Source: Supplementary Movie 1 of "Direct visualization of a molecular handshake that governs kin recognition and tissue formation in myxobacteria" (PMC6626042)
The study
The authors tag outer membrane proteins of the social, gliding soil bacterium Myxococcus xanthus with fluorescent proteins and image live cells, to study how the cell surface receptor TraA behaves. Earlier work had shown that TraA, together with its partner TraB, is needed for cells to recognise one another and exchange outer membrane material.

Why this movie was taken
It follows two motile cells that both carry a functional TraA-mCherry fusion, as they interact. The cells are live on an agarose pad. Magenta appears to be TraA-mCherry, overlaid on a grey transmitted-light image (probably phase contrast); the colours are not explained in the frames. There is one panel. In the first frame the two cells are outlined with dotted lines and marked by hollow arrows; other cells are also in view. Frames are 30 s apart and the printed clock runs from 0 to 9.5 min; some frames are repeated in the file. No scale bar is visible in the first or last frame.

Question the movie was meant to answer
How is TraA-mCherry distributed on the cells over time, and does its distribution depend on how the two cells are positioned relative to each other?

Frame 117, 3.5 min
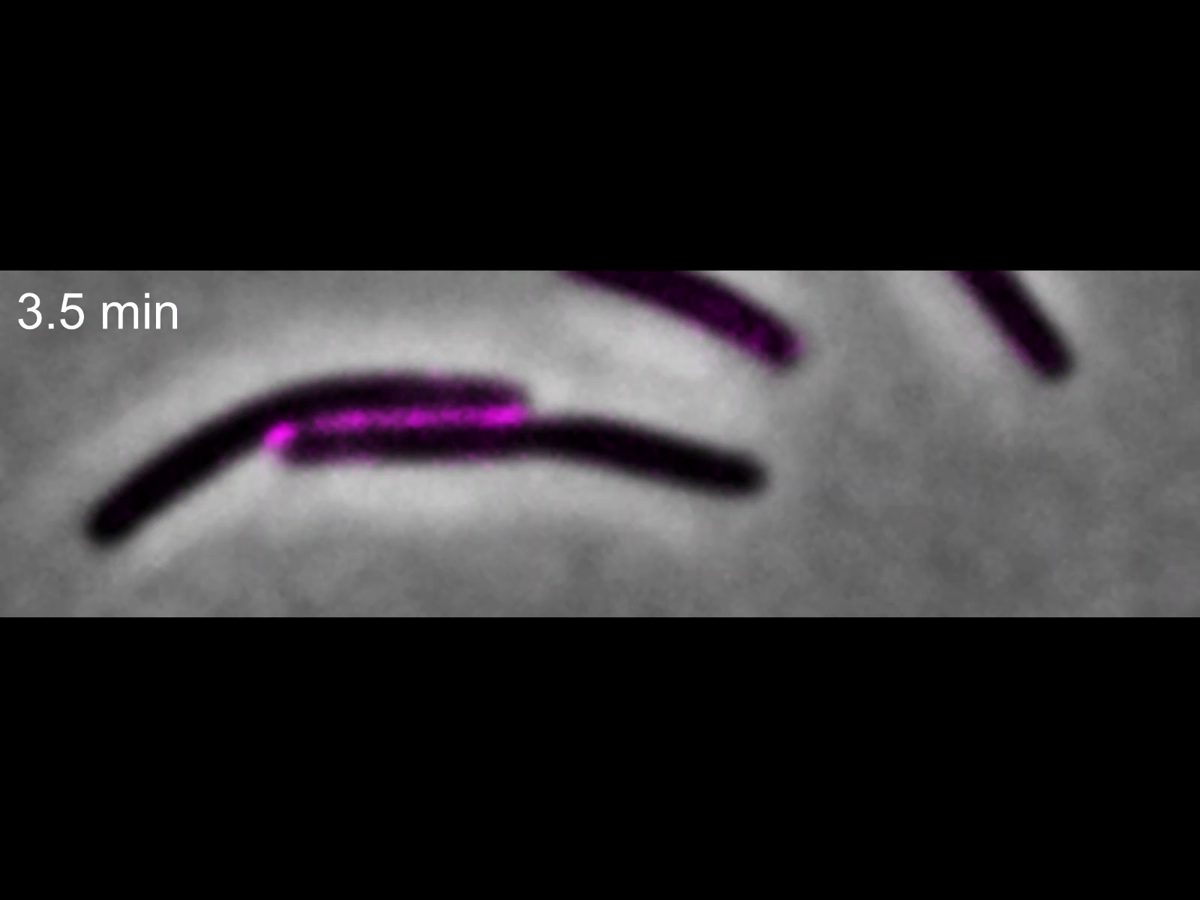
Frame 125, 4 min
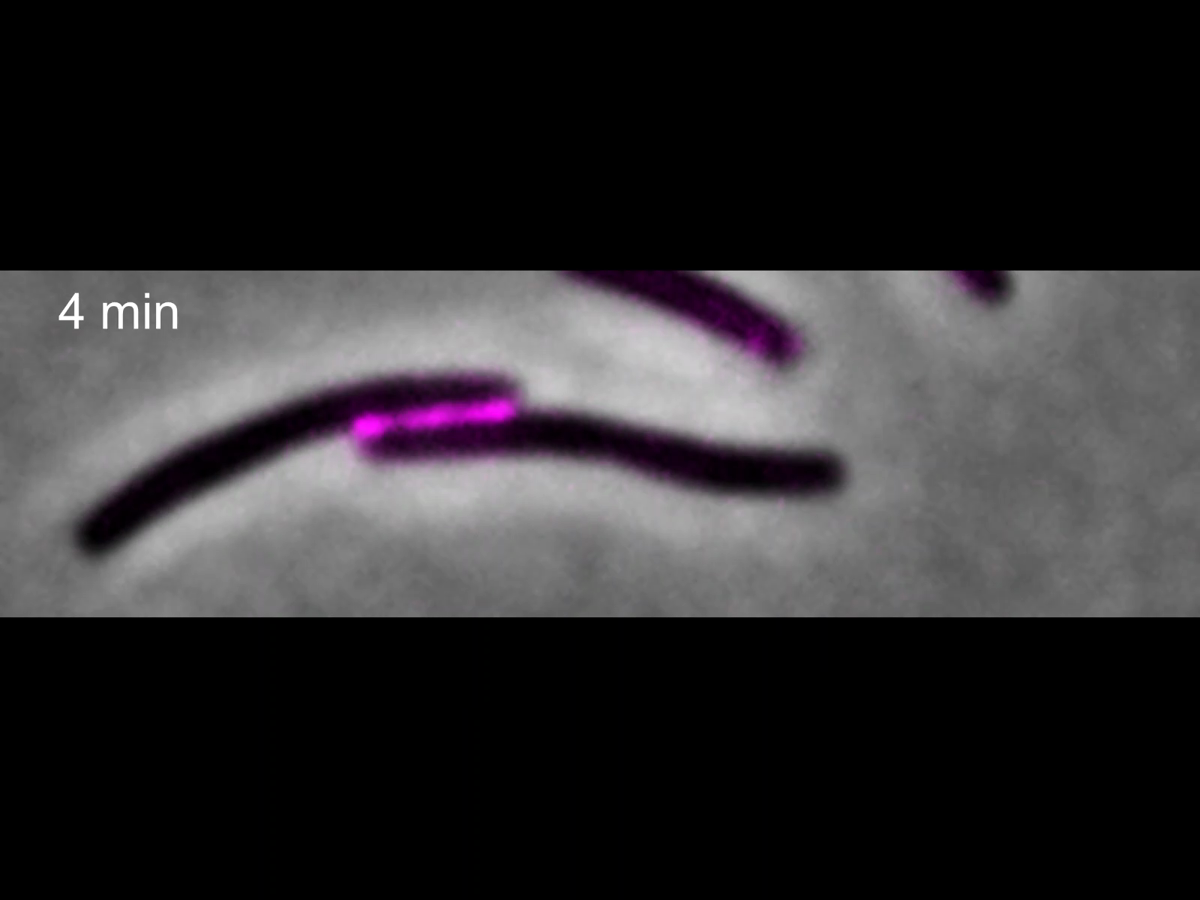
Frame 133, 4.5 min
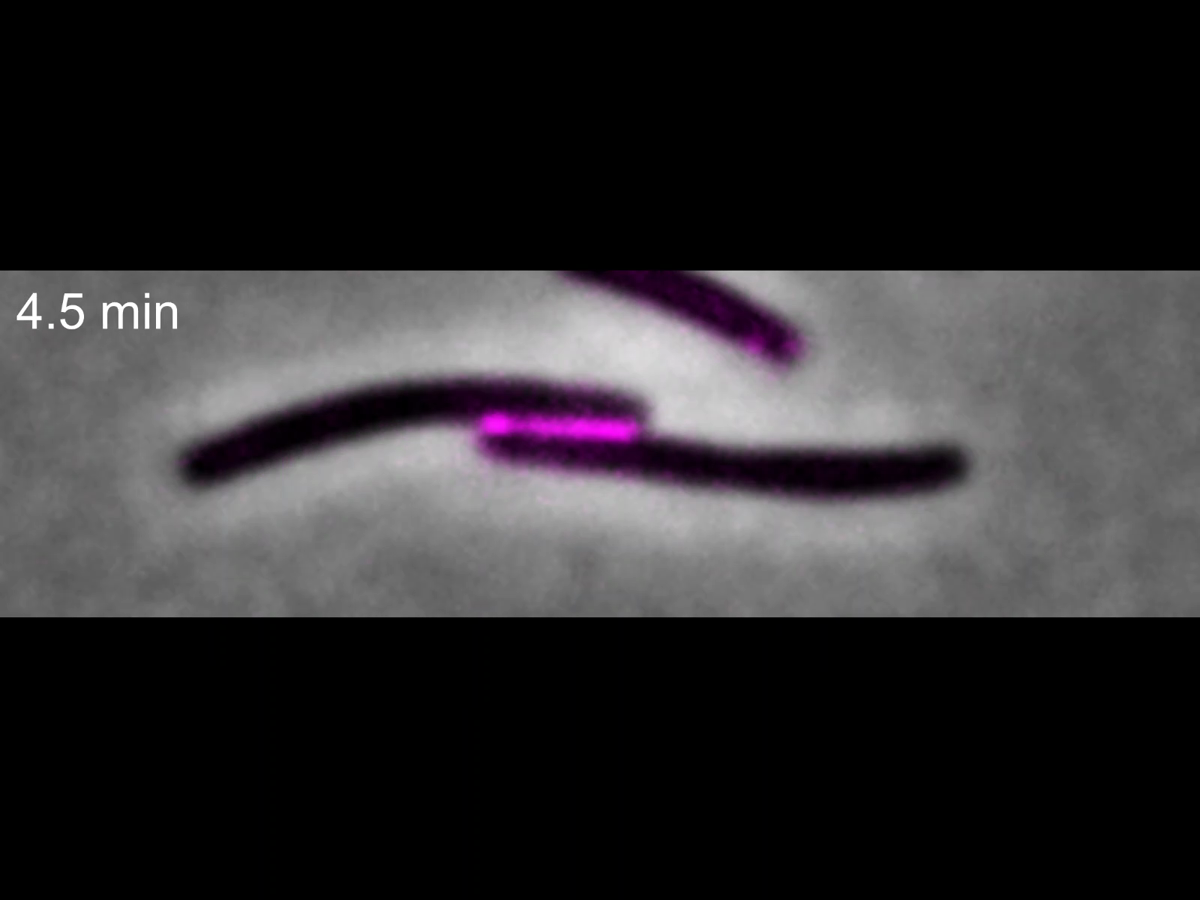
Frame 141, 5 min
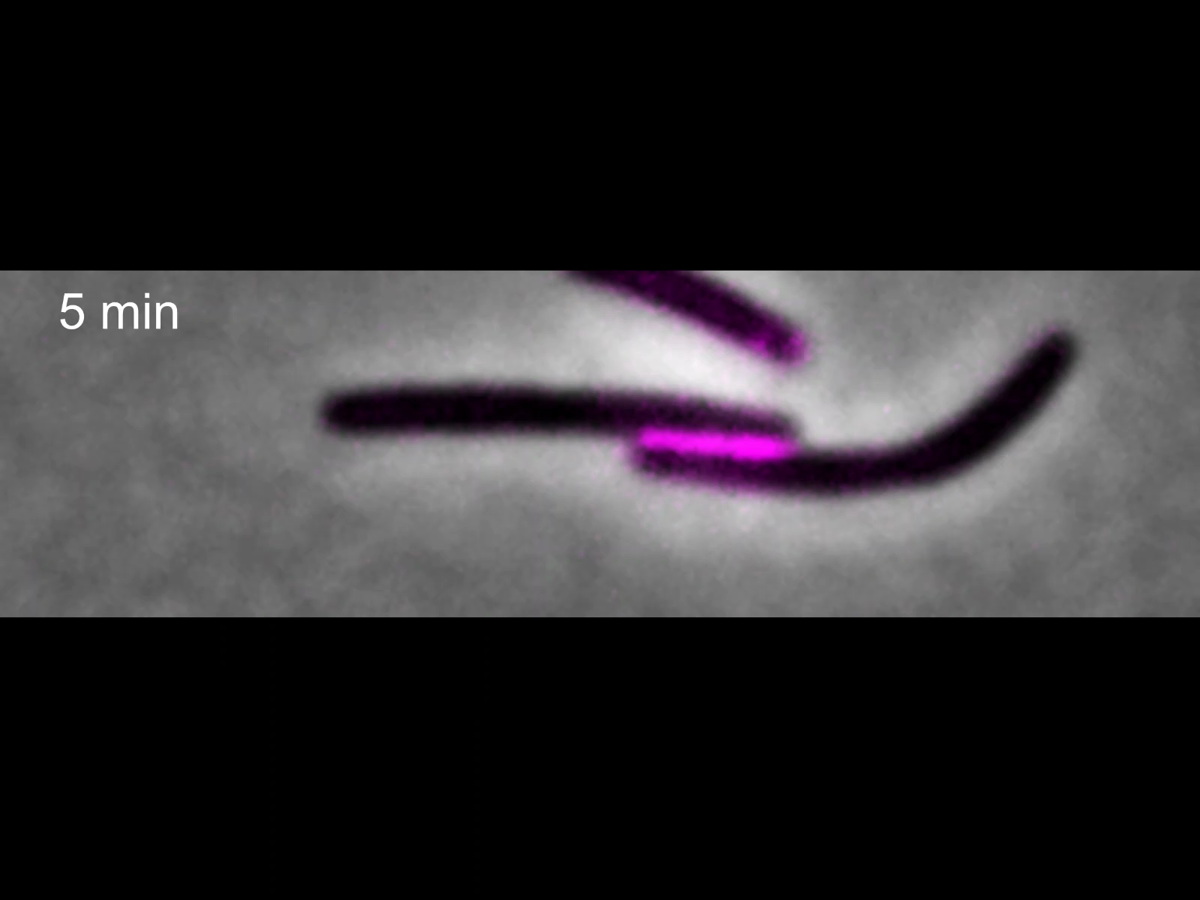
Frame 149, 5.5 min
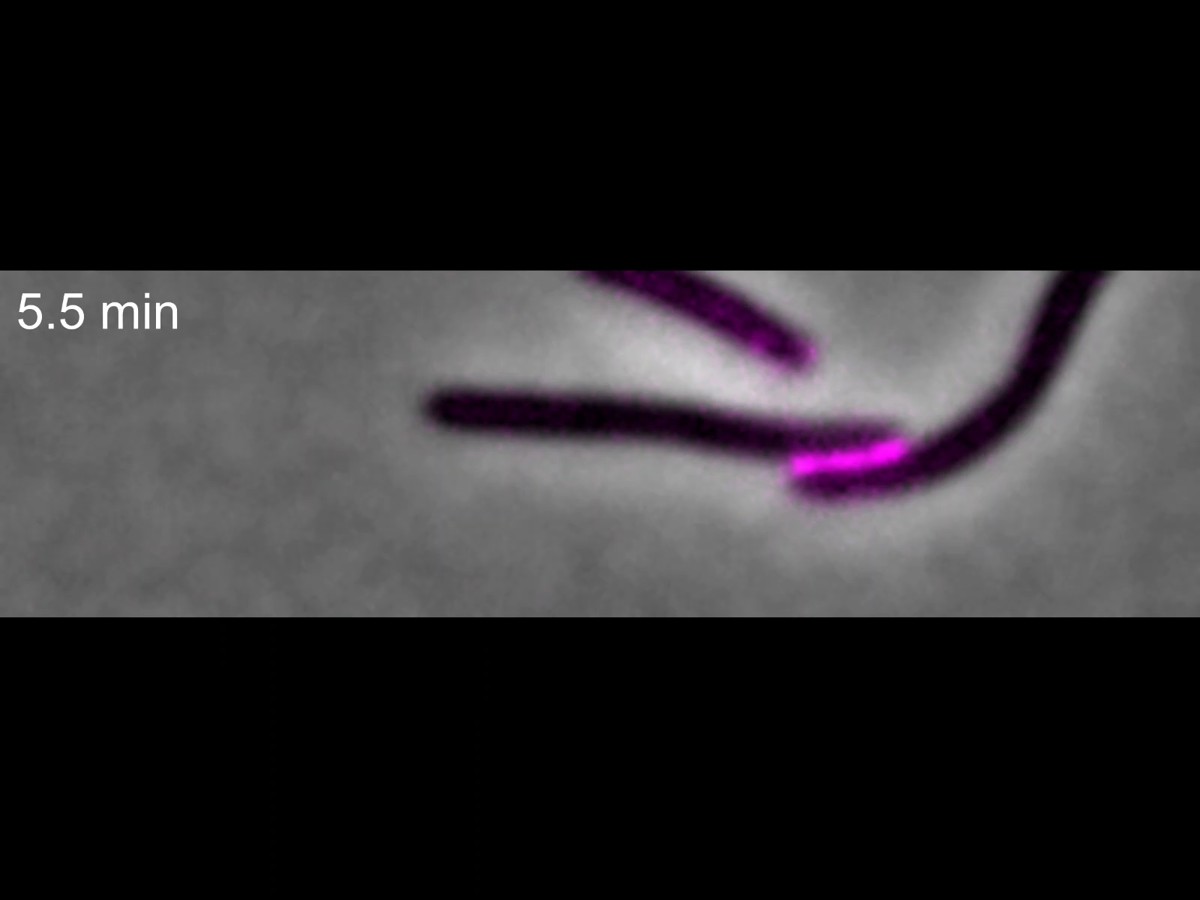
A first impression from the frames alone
Exposed membrane empties within about 30 s but refills slowly, leaving a gradient along the cell. Seen: between 3 and 3.5 min the freed halves darken out to their far poles. When receptors return from 5.5 min, the membrane beside the contact brightens while the pursuer's far half is still dark at 7.5 min. Inference: simple diffusion with capture at the contact does not readily give such fast emptying and such slow spreading over similar distances. Emptying may be mainly convective, with the sliding partner sweeping bound receptors out, while refilling relies on diffusion or on slow release. Cell rotation during gliding could also bring receptors from the far side into the contact. Slow release alone could explain part of the asymmetry.

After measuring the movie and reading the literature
Sliding cells may sweep up recognition receptors
In one filmed pair of bacteria sliding past each other, the surface uncovered behind the contact was already about two-thirds empty of the recognition receptor TraA in both cells and was slow to refill, as if bound receptors had moved with the shrinking contact, which is inferred and untested.

Myxococcus cells recognise kin when TraA on one binds TraA on another. Here two TraA-mCherry cells meet, lie side by side, slide apart until only their poles touch, then separate. The cause proposed below is untested: no nonmotile or non-sliding pair was measured, and only one pair, one retraction, was filmed with a visible TraA signal.

What is seen. In 2 of 2 cells the uncovered far part is dark as soon as it appears: 25 to 8 in one between 3.0 and 3.5 min, 28 before contact to 10 in the other, while a stationary neighbour changes by 6%. The pair's total is steady from 3 to 5 min, so receptors moved. The membrane had been in contact for 30-60 s, so collection took longer than 30 s. At 8 min both cells are brighter toward the former contact. Slow refilling is clear in one; the other regains most of its signal by 8.5 min, when its far pole also touches a third cell.

Why? Around the girth is a short path, along the cell a long one. Yet if bonds broke and stayed put as contact withdrew, uncovered membrane should be bright. Contact shrank by a third between 3.0 and 3.5 min with no loss of contact-line signal. That holds for one interval; later the signal falls, partly through saturation, and end beads are clear in one frame only.

A simple model supports bonds moving with the contact, but conditionally. One cell's relaxation after separation gives a slow mobility (0.061 cell lengths²/min, 95% 0.026-0.100). Within 0.015-0.12, sweeping wins every comparison, and neither contact-edge errors nor a black-level offset reverses this. At ten-fold higher mobility it is nearly a tie, and even the best fits are imperfect. Dragging and instant recapture cannot be separated.

The paper prints this sequence (Fig. 2a) and shows that clusters retain receptors, but in the parts read does not describe emptied membrane, gradients or sweeping. Two other printed pairs argue for caution: in Figs 3a and 5a exposed membrane stays visibly labelled, though in 5a the other partner is not mCherry-labelled and in 3a contact is mostly growing. Nonmotile cells form clusters, so sliding is not needed for capture. A later paper treats TraAB foci as anchored and relatively stationary, which disagrees with moving bonds.

So the emptying is solid for this pair; convective emptying is the better explanation at about 0.55, and generality is unknown. Raw profiles from several sliding and nonmotile pairs would decide it.

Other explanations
1. Diffusion plus capture with no transport by sliding. For: TraA is mobile and trapped at contacts; single-particle SSOM mobility (0.19 µm²/s) greatly exceeds its FRAP value here (0.010), so FRAP may understate mobility; at D of 1-2 it fits nearly as well. Against: U's gradient relaxes too slowly (95% upper D 0.1). About 25%.
2. Slow release alone. Fitted in the sweep models (about 0.3-0.8/min), so it probably contributes, but no-sweep fits at D up to 0.1 fail whatever the release rate. About 5% as sole cause.
3. Cell rotation bringing far-side receptors to the contact. Not measurable here; would help girth-wise capture. About 10% as main cause.
4. Bleaching, focus or display. Against: steady pair total and stationary cell. Offsets up to 12 units do not rescue no-sweep. About 5%; it probably deepens the darkness.

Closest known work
- Nearest: PMC6626042 (source; opened). Same: capture at contacts, slow mobility, retention; prints this very sequence. Left as new: emptied uncovered membrane, slow axial refilling, and the inference that bonds move with the contact.
- PMC12045341 (passages opened): foci stoichiometry, SSOM-PAmCherry D, and a 'bulge-and-slide' model in which sliding pulls peptidoglycan-anchored TraAB; cites the source for zipper-like coalescing. Differs: calls foci relatively stationary; in the passages read, no emptied membrane.
- PMC3721248 (abstract only): transient contact transfers OM material.
- PMC8488633 (abstract only): trapping T cell receptors at close contacts; the general diffusion trap.
Searches for sweeping or retracting contacts found no match; titles and abstracts only.

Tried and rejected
- Bleaching or flicker as main cause: rejected.
- Movie 2 as replicate: no TraA channel.
- No-sweep models: poor for D up to 0.12, near-tie at 1-2.
- First hand-set runs with sweep at FRAP-like D left uncovered membrane at 0.41-0.86 of start against 0.33 seen: girth-limited capture with 30% immobile is too slow, so good fits need faster capture or less immobile receptor.
- In checks immobile fraction barely moved from its start, and in a check the offset too (about 7.5); a check repeats this with explicit grids.
- Half sweep barely beats none at most D because losses compound; not a physical fraction.
- Absolute lengths: stated bars give short cells, so cell lengths are used.

